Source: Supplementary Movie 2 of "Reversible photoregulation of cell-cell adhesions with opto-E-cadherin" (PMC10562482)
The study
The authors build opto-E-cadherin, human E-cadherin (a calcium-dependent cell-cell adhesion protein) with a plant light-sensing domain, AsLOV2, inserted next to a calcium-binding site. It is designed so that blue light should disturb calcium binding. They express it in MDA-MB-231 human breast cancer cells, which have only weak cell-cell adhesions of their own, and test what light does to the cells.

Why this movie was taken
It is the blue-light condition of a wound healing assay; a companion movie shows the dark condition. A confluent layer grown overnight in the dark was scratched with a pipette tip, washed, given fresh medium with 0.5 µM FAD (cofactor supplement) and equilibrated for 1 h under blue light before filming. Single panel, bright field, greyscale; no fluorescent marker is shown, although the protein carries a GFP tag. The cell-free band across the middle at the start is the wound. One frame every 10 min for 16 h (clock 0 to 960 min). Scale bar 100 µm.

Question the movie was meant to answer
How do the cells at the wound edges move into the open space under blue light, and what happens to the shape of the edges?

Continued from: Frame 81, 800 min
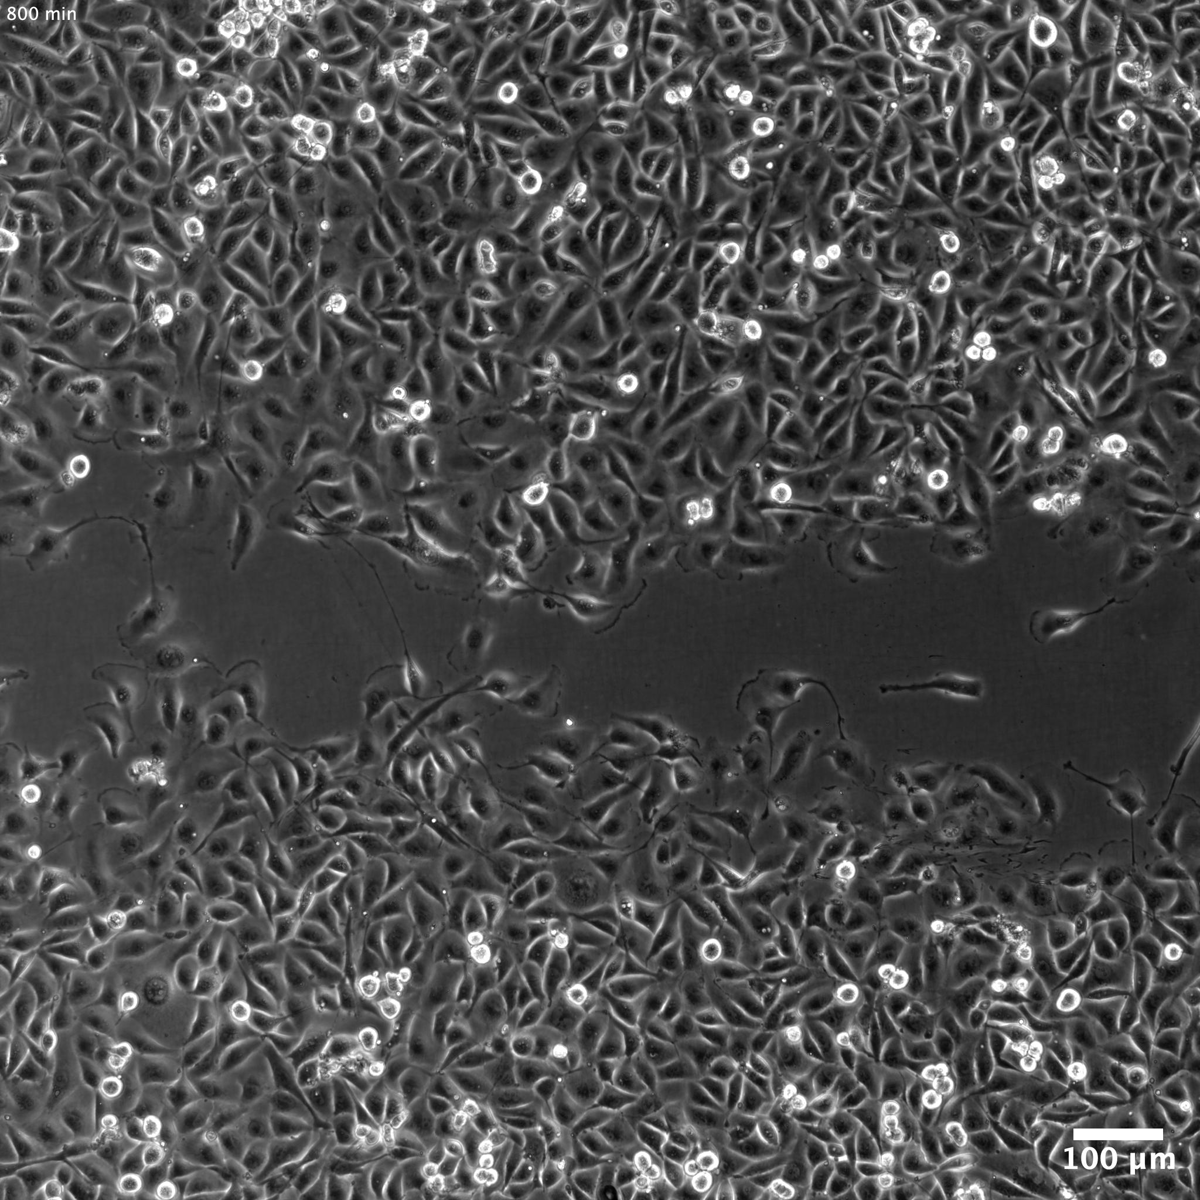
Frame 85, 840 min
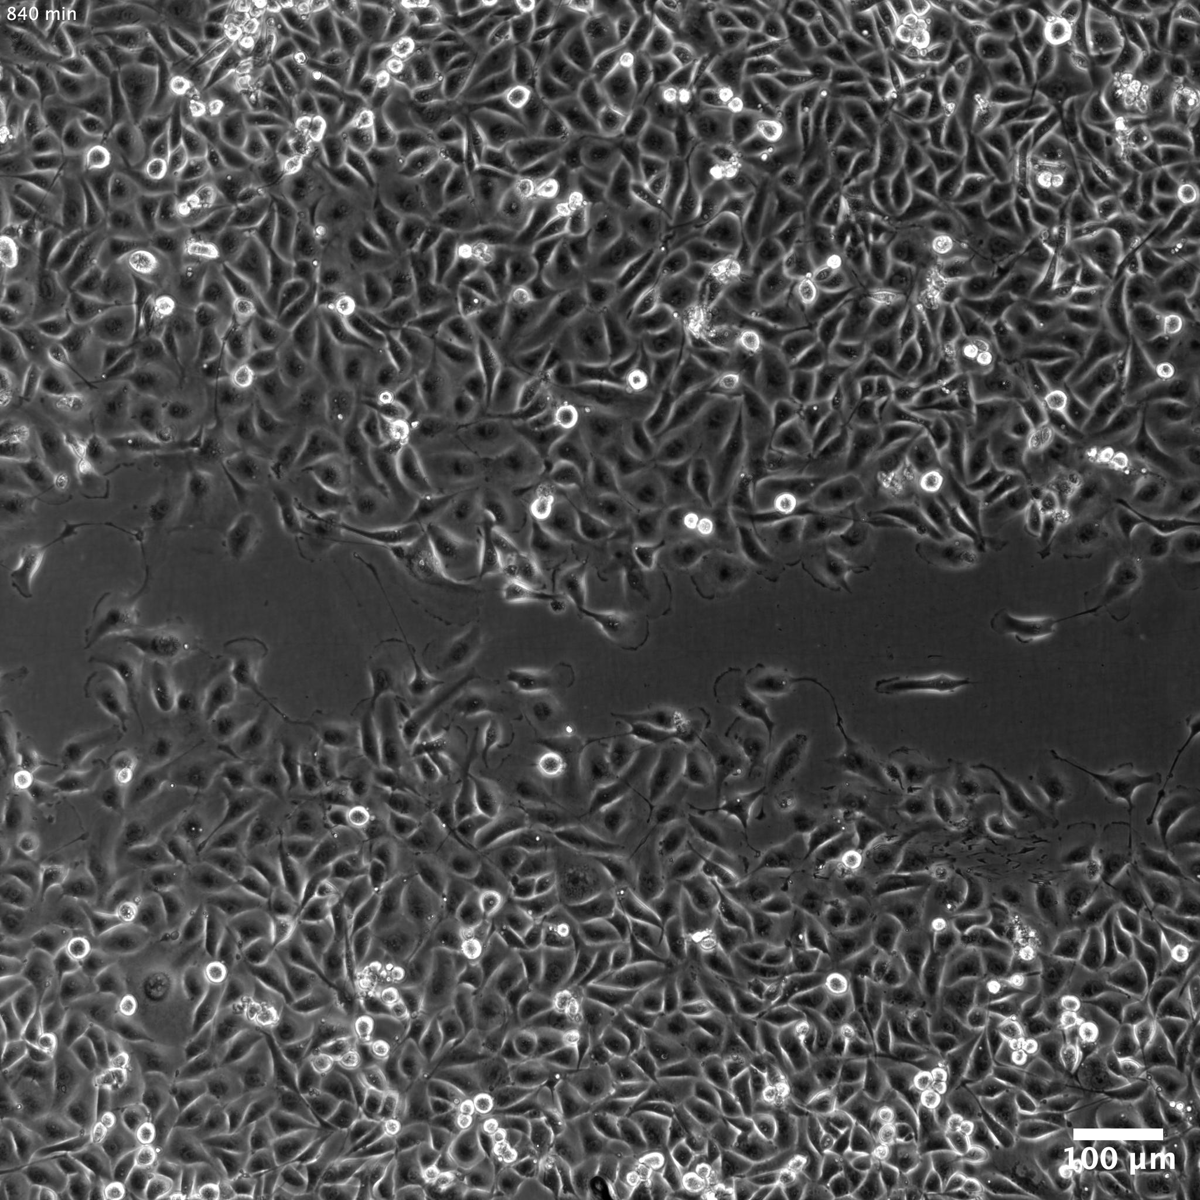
Contact now redirects some cells bridging the wound on the left instead of joining them into an advancing front. The slender daughter cell appears to turn aside from the lower cell and shift about 35 µm along the wound, probably through contact inhibition of locomotion. The bent strand between it and its sister stays fixed at its corner, more than two hours after their tails were first seen to meet, while the sister crawls off at the far left. The freed narrow cell moves about 25 µm and meets cells protruding from the lower edge, while the earlier crawler stalls there.

On the right, the upper escapee moves about 40 µm along the wound, and a cell behind it follows about 20 µm, its fan lying against the escapee's tail. The free gap cell loses its blunt front and becomes a spindle. The margins gain only about 0 to 15 µm.

The dividing upper-margin cell becomes two smooth round bodies. The ragged cell near it resolves into two flattening cells, so it too divided. At least two round cells deeper in that sheet break into ragged pieces within about 10 to 20 minutes; by the same pattern they are probably blebbing through cytokinesis, though death remains possible.

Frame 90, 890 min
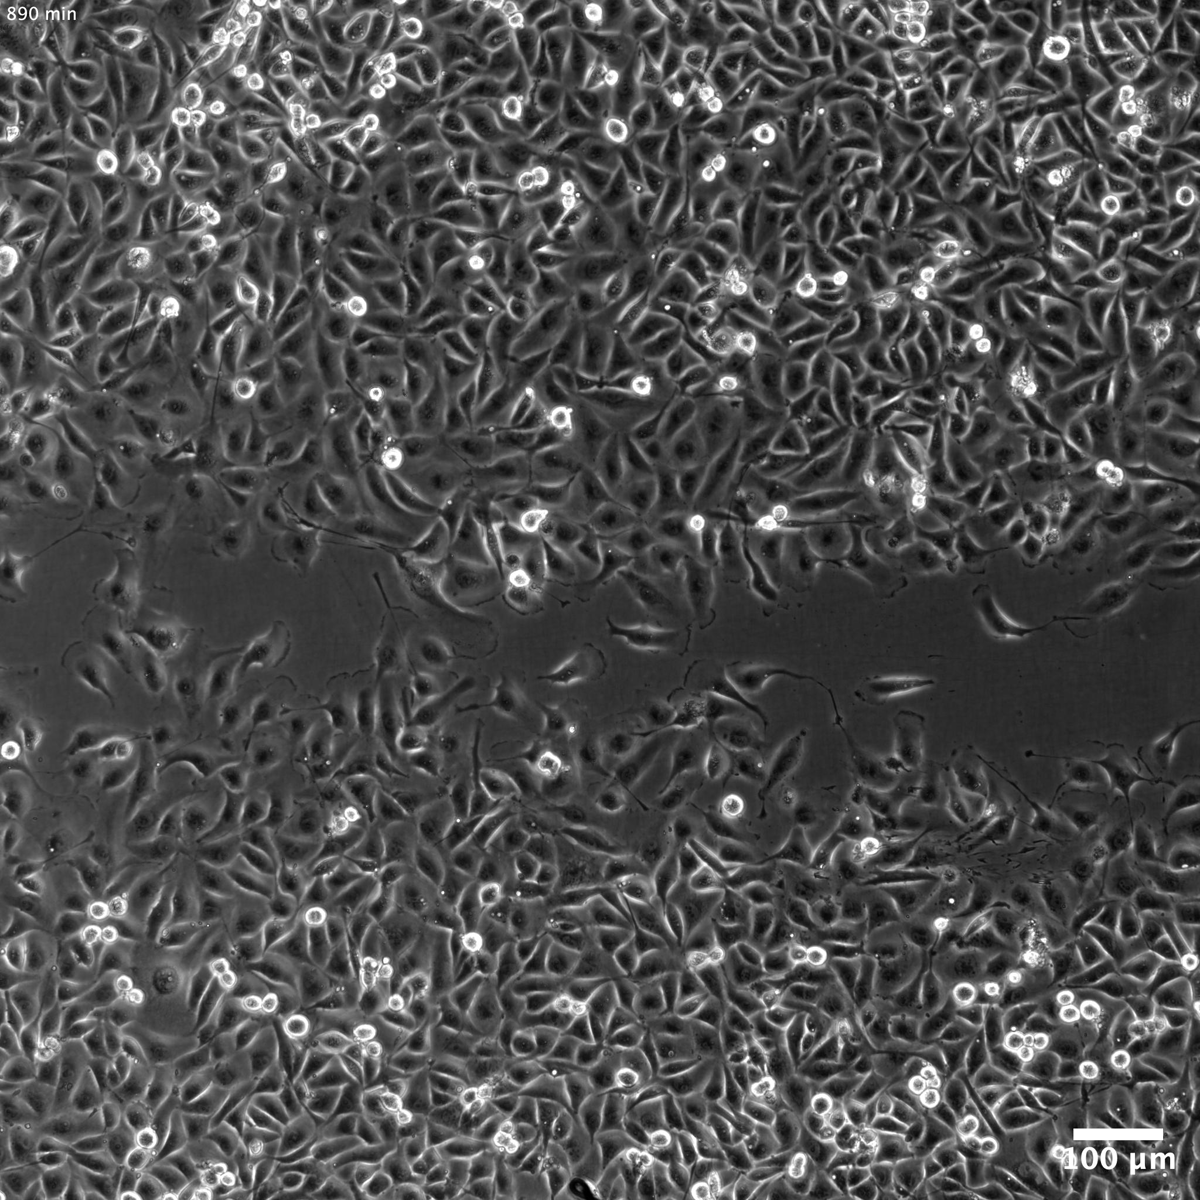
Single cells keep closing the wound between two loosely organised fronts, which still fits weak coupling under blue light. The leading cell at the centre of the upper margin lets go. It finishes as a free crescent beyond bare substrate, while a small cell from the lower edge moves about 40 µm obliquely toward it. Opposite the free gap cell, a cell of the lower edge pushes a blunt front roughly 35 µm out, flanked by open space. The continuous margins gain about 5 to 20 µm.

Direction remains poorly held. The upper-right escapee turns its front back toward its own sheet, and the free gap cell slides about 25 µm along the wound. The lower leader that had long swung on a fixed straight tail now appears to pull clear of its foothold and moves about 35 µm sideways, leaving a small dark foot on the substrate. The second lower crawler beside it shifts only slightly, the bend of its arching tail still fixed.

Two round cells near the upper margin become paired bodies, supporting mitosis. One of the ragged cells deeper in that sheet also resolves into two smooth bodies, as expected for a blebbing division. Another round cell newly turns ragged, with its fate unclear.

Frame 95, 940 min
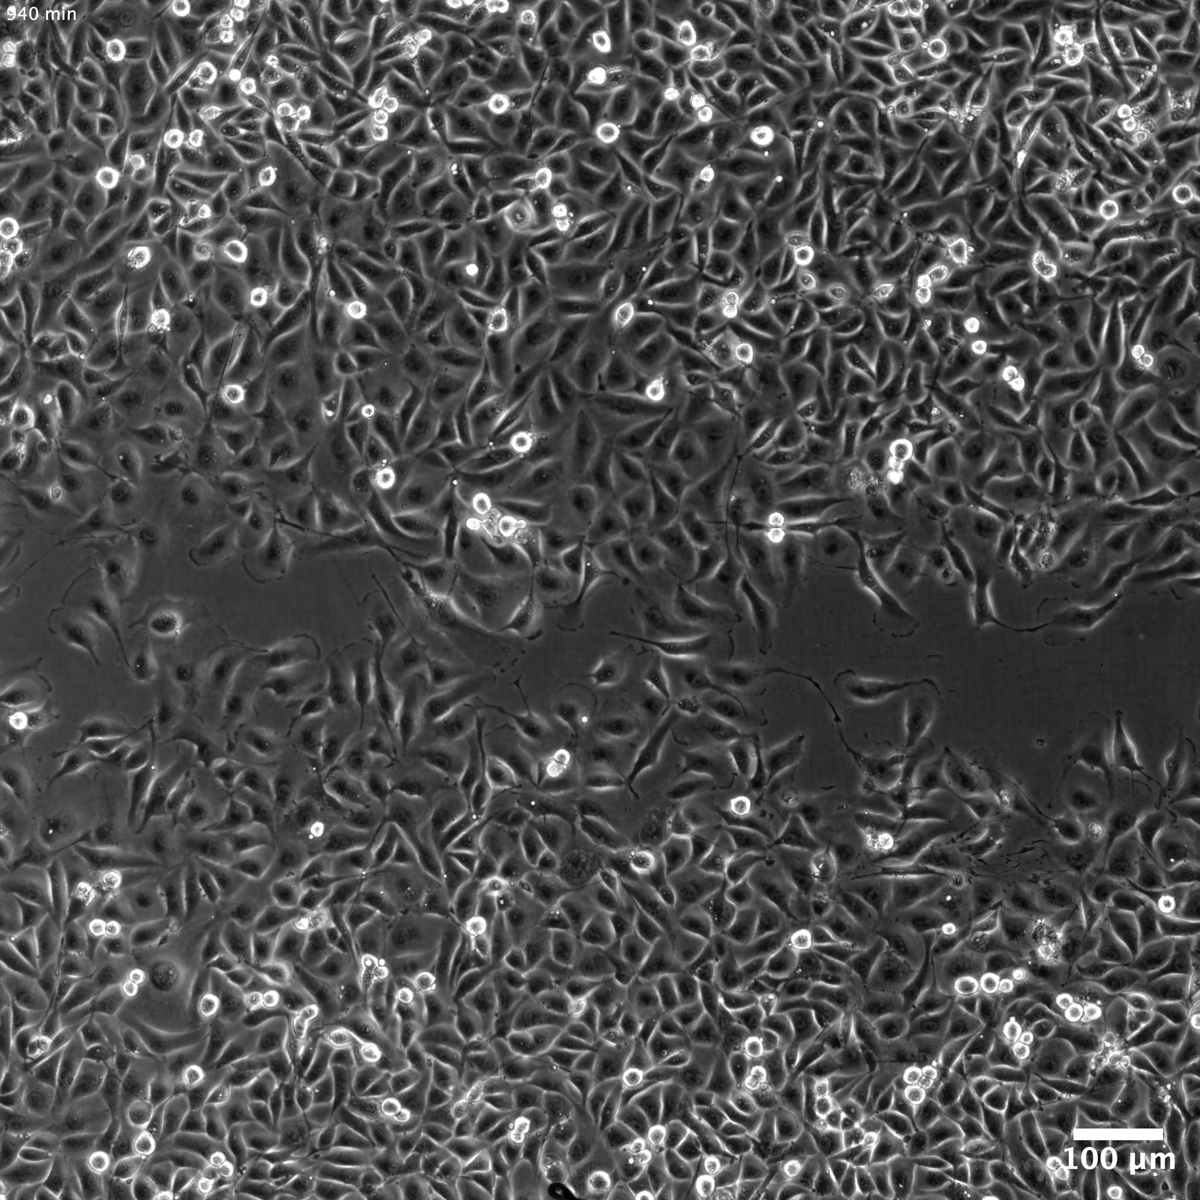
The fronts still advance through separately moving cells, and those that lead often turn back or sideways, so the edges stay irregular rather than closing as a united sheet. This remains consistent with weak E-cadherin coupling under blue light. The upper-right escapee stretches its front back until it touches its own sheet, while its long tail lies against the fan of the cell following it. Its escape was therefore reversible, although contact does not prove a cadherin junction. The free central crescent slides about 30 to 40 µm along the wound toward other protruding cells, nearly bridging the gap there.

New leaders replace it: two narrow cells on the upper margin push their fronts roughly 40 to 50 µm out, with open space beside them. The free gap cell broadens and moves about 25 µm along the wound, where a blunt-fronted cell from the lower edge comes close to its rear. The lower crawler with the arching tail also shifts sideways, the bend of its strand still fixed.

The bright pair at the upper margin stays round and unspread for most of the interval, leaving its assignment to mitosis unconfirmed. The cell deeper in that sheet that had turned ragged becomes two smooth bodies, so it too was probably dividing.

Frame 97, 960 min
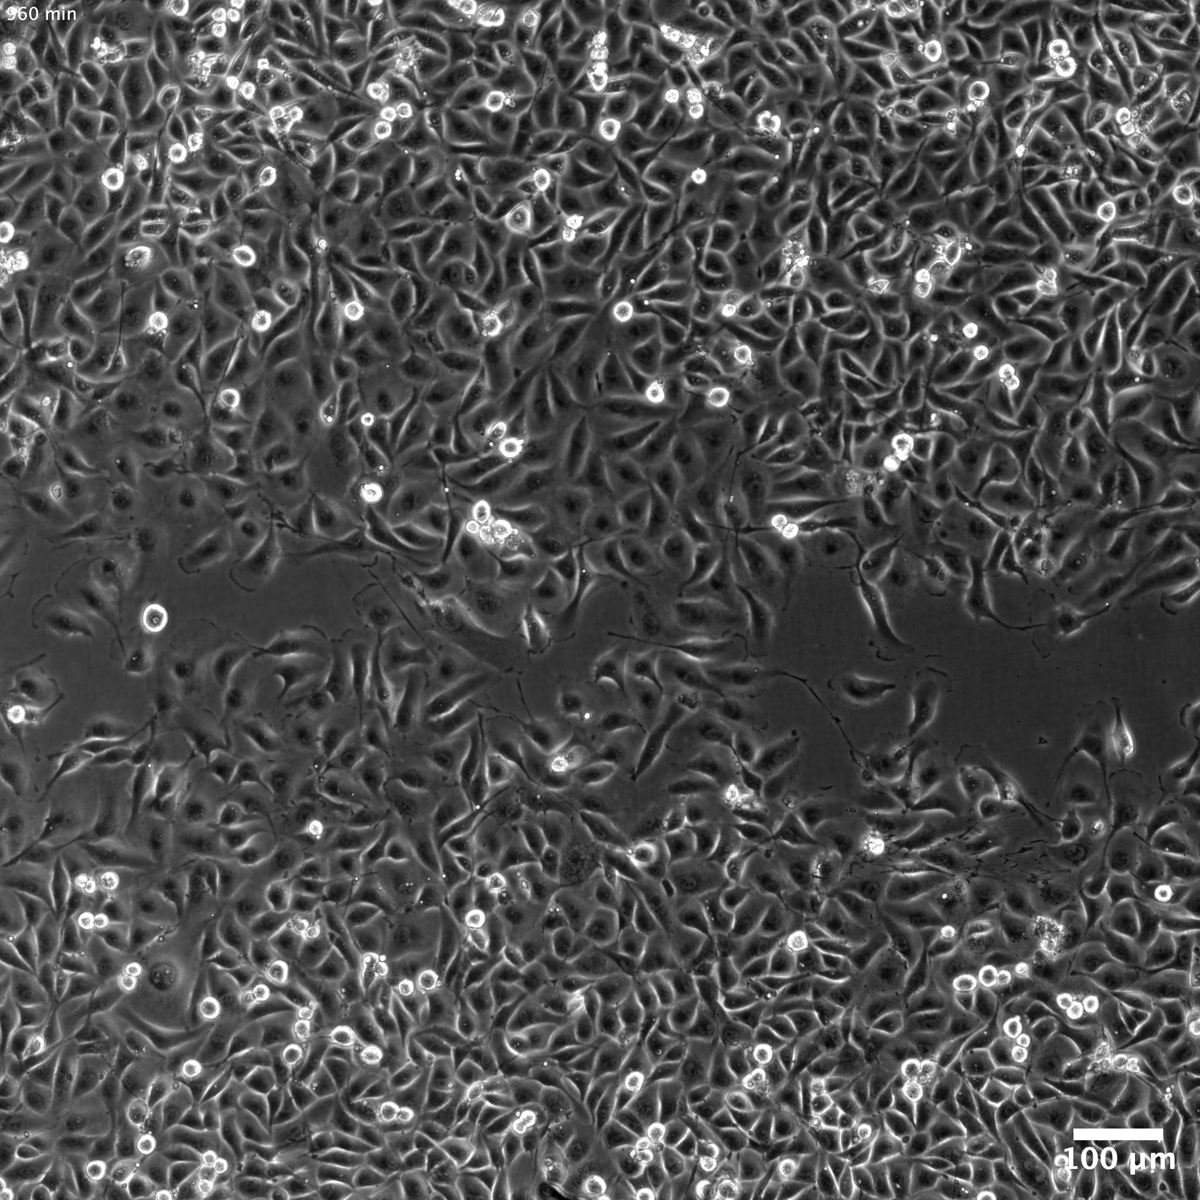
By the end, cells have nearly bridged the centre of the wound through separate contacts, but the right still has roughly 100 to 190 µm of open space between irregular fronts, and sparse open patches remain among the cells on the left. That pattern suits edges advanced by single crawlers under weak E-cadherin coupling. In the dark companion nearly all edge cells are still attached to their sheets at this time, although slender leaders also reach out there and two fronts have just met, so the difference is one of degree.

In these last 20 minutes, individual behaviour still dominates. A narrow leader on the upper margin gains about 25 µm without drawing out its neighbours. The cell following the upper-right escapee loses its fan, draws into a compact star and shifts its body roughly 30 µm along the wound toward the escapee, which hardly moves; both remain linked by the escapee's tail. The free gap cell retracts the process facing the blunt-fronted cell that had approached it, probably contact inhibition of locomotion again.

An isolated cell on the left abandons its flat shape within 10 to 20 minutes and becomes a smooth, bright sphere, probably entering mitosis, though no division is seen. The bright pair at the upper margin turns but stays unspread, so its fate remains unresolved.

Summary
MDA-MB-231 cells crawl with actin-driven lamellipodia; E-cadherin linked through catenins to actin would normally make neighbours pull together. Here, under blue light, two packed sheets with fairly straight margins faced a gap of roughly 650 to 700 µm at 0 min. By 100 min the edge cells had moved from spreading to crawling, with margins finely scalloped. The first clear single cell left the lower sheet by 230 min, touched it again at 350 and was free again by 400. From about 500 min, escapes, thin-necked leaders and trailing tails became common, and leaders often turned sideways or back. Edge cells also stopped to divide, the first at the lower bulge near 140 min and two far-advanced cells by 580 min; several rounded cells turned ragged for 10 to 30 minutes and then became clean pairs, so they were blebbing through division rather than dying. Individual cells bridged the left by 800 min and nearly bridged the centre by 960, while the right stayed about 100 to 190 µm open. Both sheets remained mostly continuous, closing at a steady 18 µm per hour per edge. Weak coupling probably explains the solitary advances; crowding may explain the continuity.

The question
Under blue light, the cells advance as loosely associated, individually polarised crawlers behind which the packed sheets follow. The edges change from fairly straight (0 min) to uneven (350 min), then to ragged, with isolated cells, thin necks and bare patches (580 and 760 min), and stay irregular at 960 min. Leaders rarely draw neighbours out; the upper-left lobe was a partial exception until its cells splayed apart.

The dark companion supports an effect of light. Its edges close more slowly (about 13 µm per hour each) and stay smoother: at 580 min the upper edge deviates by about 16 µm from a smooth curve in the dark and 31 µm in light, the lower edge by 26 and 40 µm. Cells rarely detach there. The difference is one of degree, since slender leaders and a first bridge appear in the dark near the end. It is also one field each, and the dark sheets are denser with a narrower gap. Light on cells without the construct is not shown, and no junctions are visible, so weakened E-cadherin is the likely cause, not one seen directly.

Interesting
First, several crawlers were held by long tails with fixed tips, and one lower leader swung around its tip from about 680 min until it pulled clear near 870 to 890. Slow substrate release may steer cells and limit escape. I am confident of the anchoring, less of the steering. Paxillin imaging and laser-cutting tails would test it.

Second, the two daughters of a lobe cell that divided at 580 min crawled apart with their tails meeting in one bent strand, from 720 to at least 840 min. It may be a persistent bridge from division or two retraction fibres sharing a foothold. A membrane and midbody label would tell. Such links could be mistaken for cadherin tethers.

Third, free space alone gave little forward direction. The lone survivor barely travelled over the first 400 min, and escaped cells often turned along the wound. Contact with cells behind may supply direction through contact inhibition of locomotion. Confidence is moderate, given few cells. Tracking persistence against neighbour number, in light, dark and sparse cultures, would test this.

Fourth, the lower margin lagged near the dark marks on the substrate (350 min), where cells later lay elongated along the wound (580 min). Scratch damage may guide or slow cells. Confidence is low, since cells aligned similarly elsewhere. Comparing scratches with barrier-made gaps would separate substrate effects from adhesion.

